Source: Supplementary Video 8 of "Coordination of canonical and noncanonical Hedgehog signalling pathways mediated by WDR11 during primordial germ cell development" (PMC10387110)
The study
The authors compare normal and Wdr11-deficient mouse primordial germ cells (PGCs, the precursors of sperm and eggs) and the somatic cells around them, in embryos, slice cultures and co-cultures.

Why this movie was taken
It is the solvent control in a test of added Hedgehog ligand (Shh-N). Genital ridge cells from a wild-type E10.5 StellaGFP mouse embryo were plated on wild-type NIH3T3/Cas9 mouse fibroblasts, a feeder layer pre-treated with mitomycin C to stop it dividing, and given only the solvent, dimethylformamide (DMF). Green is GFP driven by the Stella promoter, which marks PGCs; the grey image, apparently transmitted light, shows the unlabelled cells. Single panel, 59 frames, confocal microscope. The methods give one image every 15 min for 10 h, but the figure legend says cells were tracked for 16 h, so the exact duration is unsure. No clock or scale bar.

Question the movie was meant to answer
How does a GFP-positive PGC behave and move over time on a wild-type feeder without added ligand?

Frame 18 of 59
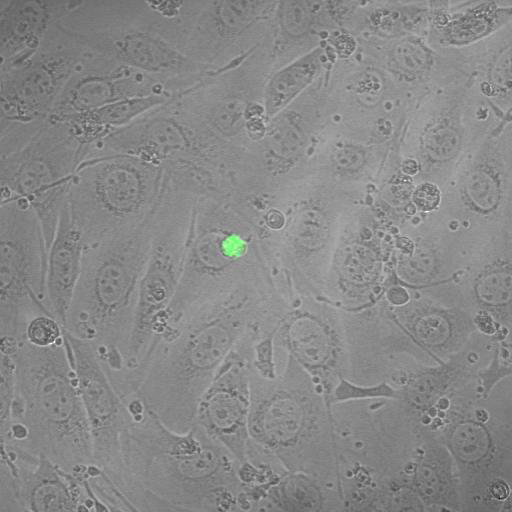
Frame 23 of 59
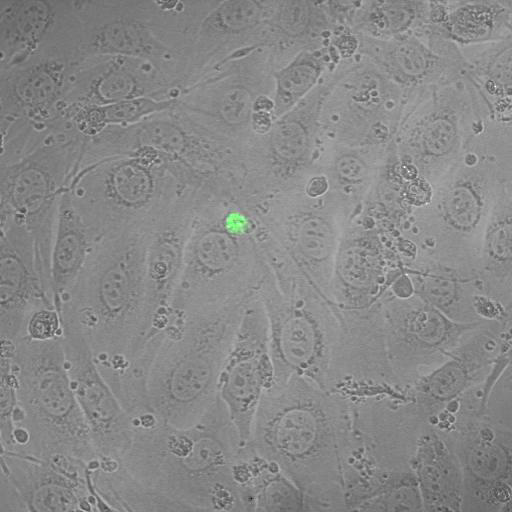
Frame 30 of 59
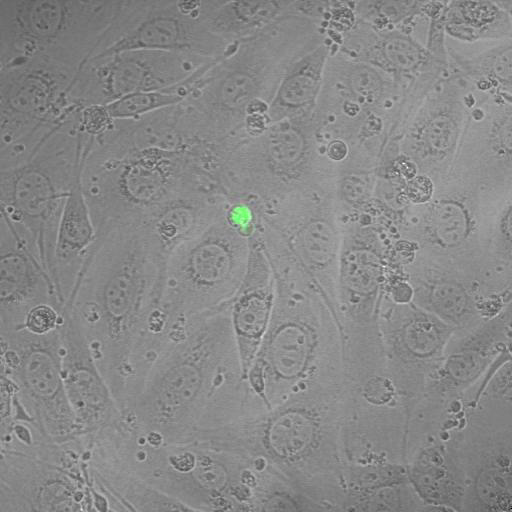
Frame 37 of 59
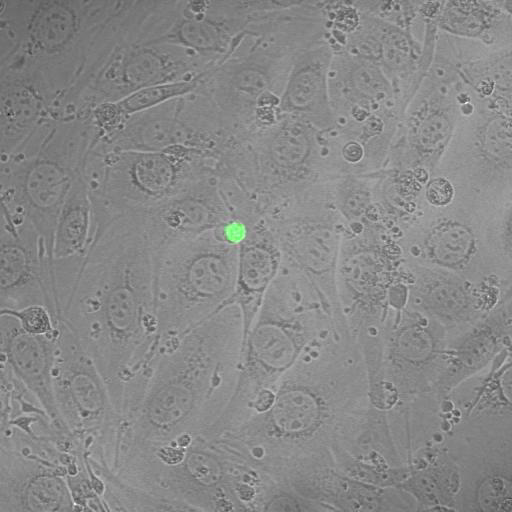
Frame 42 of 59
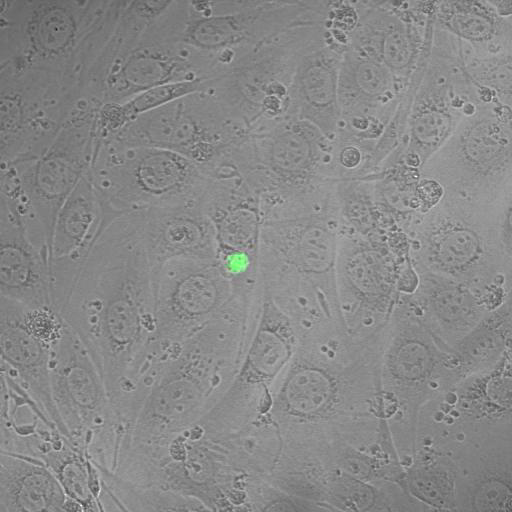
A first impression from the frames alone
The weakly GFP-positive bulge travels slowly around the germ cell's circumference in one direction. The bulge lies on one flank at frame 22, shifts to the rear quarter through 24-30, reaches the next quarter at 32 and the opposite flank by 34-37. Over the sampled frames this is roughly half a turn in a consistent sense. Repeated independent blebs would more readily appear at scattered positions. In some embryonic cells, blebs that travel round the margin (circus movement) are known, but they usually circle in minutes, much faster than this. Alternatives are rolling of the whole cell, dragging of an attached body by the approaching feeder, or several blebs undersampled at about 15 min.

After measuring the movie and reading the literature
Germ cell swings past a lagging bulge
In one cultured mouse germ cell, a faint bulge seems to travel slowly round the cell, but for most of that time the pattern is what one would see if the cell body changed direction while the bulge lagged behind like a trailer.

What is seen, in one cell, is a weakly green bulge on the right flank at frame 22, below the body at 24-30, lower left at 32-33 and, as a clear blister nearly without GFP, on the left at 34-38. Hand marks and an automatic angle broadly agree to frame 33, and the net turn from frame 20 to 38 is 207 degrees. The first reader's description is therefore right for those frames. It is less right about one consistent direction: at frame 19-20 the bulge jumps about 99 degrees the other way, and including that jump removes the one-way bias.

Is it a bulge travelling round the cell? Probably not. From frame 20 to 34 the body's motion accounts for 176 of 185 degrees. At frames 20-22 and 30-33 the bulge scarcely moves in the field while the body moves past it. A trailer with a fixed link, given only the path and one starting angle, predicts the angles with 10 degrees mean error, against 71 for rotated paths and 30 for shuffled steps; starting at frame 21 or 22 gives the same error. This is the reader's 'dragging' alternative, although it is not shown that a feeder does the dragging.

The limits are clear. The model fails if it must predict the jump at frame 19-20, and it fails after frame 34, when the cell moves fast to the left with the blister ahead. The window was chosen after looking. One-step correlations that first seemed supportive proved uninformative under a jitter control, and an unbiased lobe-against-step test is not significant in any of three movies. An ordered turn appears in none of the five other movies opened. Texture is too unstable to exclude turning of the whole cell. Re-forming blebs at a slowly turning rear remain possible. The cause of the lag is untested; a feeder edge seems to end at the bulge in frames 27-37, which is only a suggestion.

The paper uses these movies only for distance (Figure 8); Figures 2 and 5, the passages read and the supplement do not describe the bulge. The nearest paper opened describes front protrusions on mouse germ cells. Trailing uropods in other cells are established knowledge. What is left is a single possible example, of modest interest. Imaging every 10-30 s with membrane and actin labels, a nuclear mark and a labelled feeder would decide it.

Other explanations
1. Blebs re-forming at the cell rear, undersampled at about 15 min (about 15%). For: f19-20 jump, changing GFP, loss at f34. Against: mean step 13 degrees versus 90 for independent positions; a plain 'opposite to the last n steps' rule fits worse (37-81 degrees for n = 1-5). A rear axis with longer memory would look like the trailer and is not excluded.
2. Rolling or turning of the whole cell (about 12%). For: transmitted-light texture best-fit turns in f31-34 share one sign (-35, -15, -15, -30), correlation 0.62-0.68. Against: GFP gives -15, -30, 85, -45; f22-24 disagree. The control recovers an imposed 40 degrees at r 0.97, but real texture does not persist, so the test is undecided. It could accompany the lag.
3. True slow circus movement, a bulge wave round the cortex (about 10%). For: the ordered turn; a constant-rate line with both ends fitted gives 16 degrees error. Against: it pauses for six frames and the bulge itself contributes about 9 of 185 degrees.
4. Separate body or debris dragged along (about 7%). For: GFP-free blister from f34. Against: GFP in the bulge, continuous with the body in f19-30.
5. Drift, repeated frames or display artefact (about 1%).
Injury or early death blister is compatible with several of these: core GFP rises from about 100 to 120 and the cell is round later, but GFP lasts to the end.

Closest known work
Nearest opened: PMC12998503 (passages). Same: mouse PGCs with rounded bodies and occasional bleb-like protrusions (more under cytochalasin D). Differs: protrusions described at the front, in tissue; no lagging bulge in the passages read.
PMC8260996 (passages): zebrafish PGCs have a rear rich in ezrin, Esyt2a and septins that inhibit blebs. Same: a defined rear. Differs: not a swelling.
PMC9337749 (passages): bleb review; rear ezrin; lists an ezrin-rich uropod-like structure in blebbing cells (Lorentzen 2011, not opened). No travelling-bleb passage returned.
PMC3863412 (passages): Xenopus PGC blebs in vitro. PMC3188585 (passages): Stella-GFP mouse PGC motility movies; no bulge passage.
PMC4328143, PMC2808253 (search openings only): stable-bleb cells, T-cell uropods. PMC9786993 (opening only): migrasomes on retraction fibres.
Left as new: one example of a bulge lagging for about 15 frames on a mouse PGC in culture.

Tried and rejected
Withdrawn: the one-step trailer correlations (main r 0.47 and 0.58). A control with the bulge fixed in the field and pure centroid jitter gives r of about 0.99, so one-step correlation does not test the trailer; the same applies to Movie 10 (r 0.55, n 40 steps; r 0.64 with core steps) and Movie 9 (r 0.38, n 9, P = 0.13). The multi-frame prediction is kept, since jitter does not accumulate into a path.
Also withdrawn: negative lobe-versus-step cosines (main -0.34, P = 0.05; Movie 9 -0.67, P = 0.003; Movie 10 -0.32, P = 0.01) share a centroid. With an earlier, unshared step they are -0.46, -0.30 and -0.21, P = 0.14, 0.11 and 0.12: not significant in 3 of 3 movies.
Hand-marked angle against step over f19-38: mean cosine 0.08. Sign-flip test fails with the f19-20 jump. Over f19-34 and f20-38 the body/bulge split is 185/-98 and 306/-99 degrees, so the near-total body share holds only for f20-34. Short windows: f20-27 does not beat shuffled steps (P = 0.16), f27-34 is P = 0.10 and 0.07. Texture rotation undecided. Bright-core centre instead of full centre: error 9.7 degrees.

